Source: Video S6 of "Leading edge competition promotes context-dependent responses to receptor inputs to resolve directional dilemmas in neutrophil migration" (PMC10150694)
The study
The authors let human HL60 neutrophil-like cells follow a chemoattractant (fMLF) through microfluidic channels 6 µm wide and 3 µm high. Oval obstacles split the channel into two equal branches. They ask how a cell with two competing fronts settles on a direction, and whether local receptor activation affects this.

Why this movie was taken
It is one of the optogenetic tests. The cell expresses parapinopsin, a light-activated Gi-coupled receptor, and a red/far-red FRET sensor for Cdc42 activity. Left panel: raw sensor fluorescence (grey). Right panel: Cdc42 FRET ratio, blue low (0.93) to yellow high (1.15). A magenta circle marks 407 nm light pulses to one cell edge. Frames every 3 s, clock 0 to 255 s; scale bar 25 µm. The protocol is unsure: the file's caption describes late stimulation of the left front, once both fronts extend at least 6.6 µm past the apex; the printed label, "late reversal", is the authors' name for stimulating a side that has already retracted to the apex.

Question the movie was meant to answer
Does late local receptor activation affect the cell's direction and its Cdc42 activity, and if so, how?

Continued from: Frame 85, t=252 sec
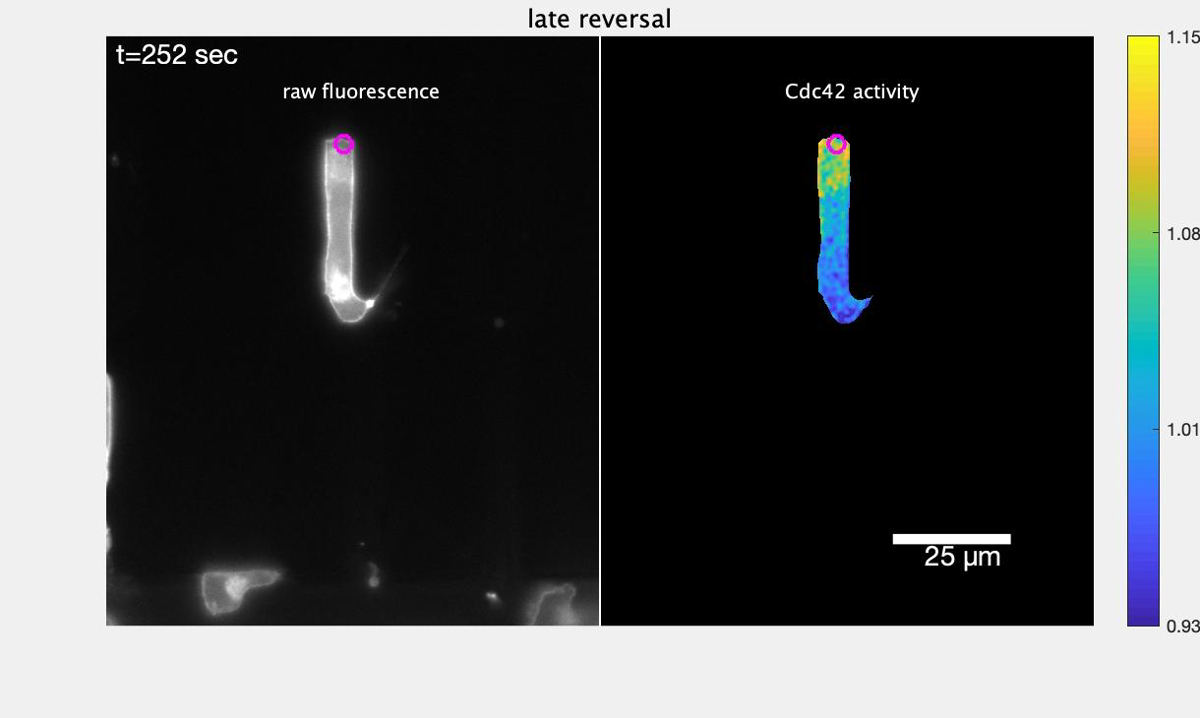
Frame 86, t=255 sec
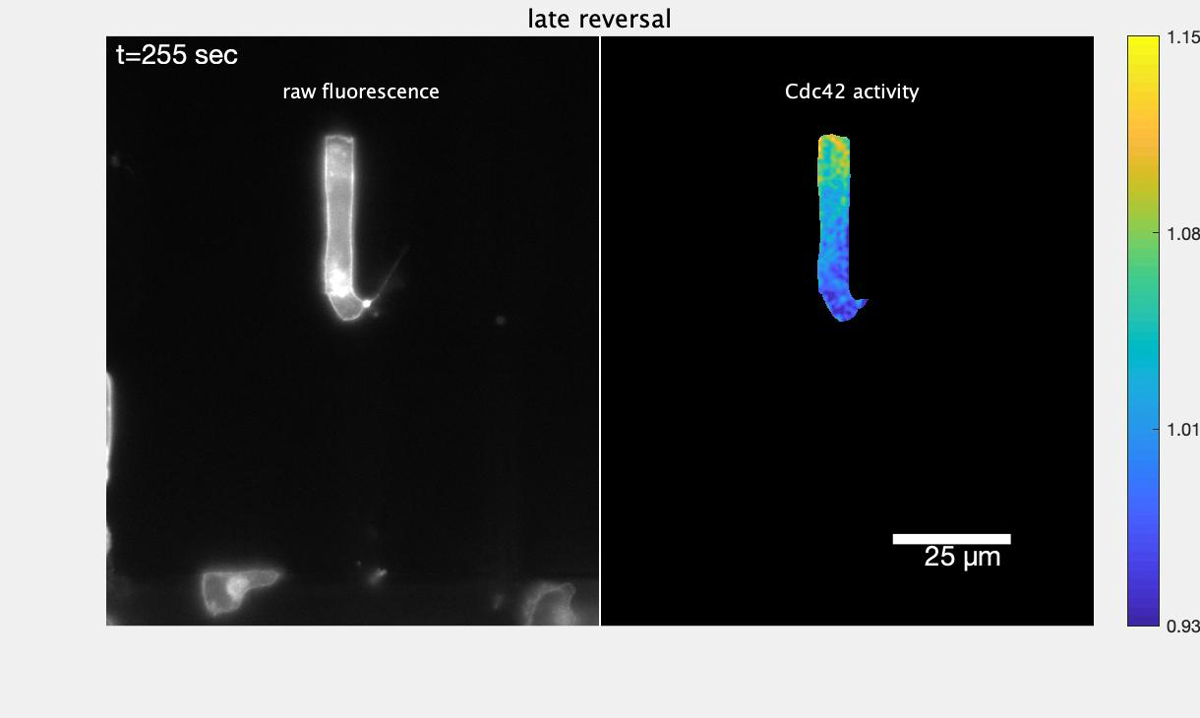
The cell simply continues in its resolved state: the left front keeps pushing while the last of the former right front is drawn in as tail. In these 3 s the front gained about 1 µm and the hook was drawn in by about half a micrometre. The thin strand's far end stayed fixed, again as expected for a retraction fibre.

Cdc42 keeps its single axis, highest at the left tip and lowest around the hook. The tip looks slightly less active than at 252 s, but the change is within the earlier flicker. No pulse is marked now, yet one frame is too short to test whether the front depends on light.

The cell's final direction therefore matches both the stimulated side and the small lead it had before stimulation. The movie shows no reversal of a retracted front, despite its printed label, and no clear pulse-locked Cdc42 response.

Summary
The neutrophil-like cell moves by pairing a Cdc42-active front, where actin probably pushes, with a contractile rear. At 0 s it had one domed front arriving at the obstacle and one steep Cdc42 gradient. By 66 s the obstacle had split that front into two nearly equal lobes, each with its own zone of active Cdc42, while the blebbing tail advanced and supplied material. The left lobe held a small lead from about 81 s. Both fronts kept extending past 114 s, when pulses began on the left one. From about 147 s the right front buckled on its inner side and lost breadth; by 195 s it was a thin finger, about 2.5 µm behind. Its tip stalled and lost Cdc42 activity by about 201 s, then it retracted about 11 µm by 228 s, becoming the new rear, and its shaft lost activity as it did so. The organelles followed into the left arm by 252 s, and a single Cdc42 gradient returned. This fits competition through membrane tension, known in neutrophils (PMC4900667), or shared components, but neither was measured here.

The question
The movie answers this only partly. The cell went toward the stimulated left side, but that front already led by almost 1 µm before the pulses, so they may have helped, done nothing or merely accompanied the win. Cdc42 showed no clear pulse-locked rise: the two fronts were equally active on average from 114 to 189 s, and the lasting left-sided difference appeared only when the right tip failed (about 192-201 s), then grew as that arm retracted. Companion movies suggest the assay can show more. In Video S9, stimulating a retracted front swung the Cdc42 balance to that side within about 10 s; in Video S4, a left-sided excess built up within about 20 s of the first pulses, well before the right front retracted. Here the marked spot also lay partly off the cell's edge at 132 and 144 s and toward the lobe's inner side at 135-144 s, so the early dose was uneven. No retracted front was rescued, so "late reversal" is not shown; the sequence fits late stimulation of an extended front. Unstimulated cells and pulses to the trailing front are needed.

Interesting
1. The losing front narrowed about 50 s before it retracted (147 to 201 s), from nearly 7 to under 4 µm, while its tip still advanced and before its Cdc42 fell below the left's. The narrowing is clear here, but the losing fronts in Videos S4 and S5 kept close to full width until they stalled, so it is not a general sign of defeat. Test: measure front width and labelled actin in many unstimulated cells.

2. Cdc42 dipped in both fronts nearly together (about 90, 123, 153 and 180 s), including before light. The cell body dipped too, and similar joint flicker appears in companion movies, so a ratio or focus artefact is at least as likely as a cell-wide signal such as tension; confidence in a biological link is low. The left-right difference is therefore safer to read than either front alone. Test: cross-correlate the fronts, using a dead sensor as control and a tension reporter.

3. The brightest organelles sat toward the losing right branch from about 156 to 204 s and moved back only as that arm retracted, although a fainter granular patch lay behind the left tip from about 156 s. The main cluster's position therefore did not dictate direction here; one cell cannot establish a rule. I am confident of the order, but not of the organelles' identity. Test: label nucleus, Golgi and centrosome, and perturb microtubules.

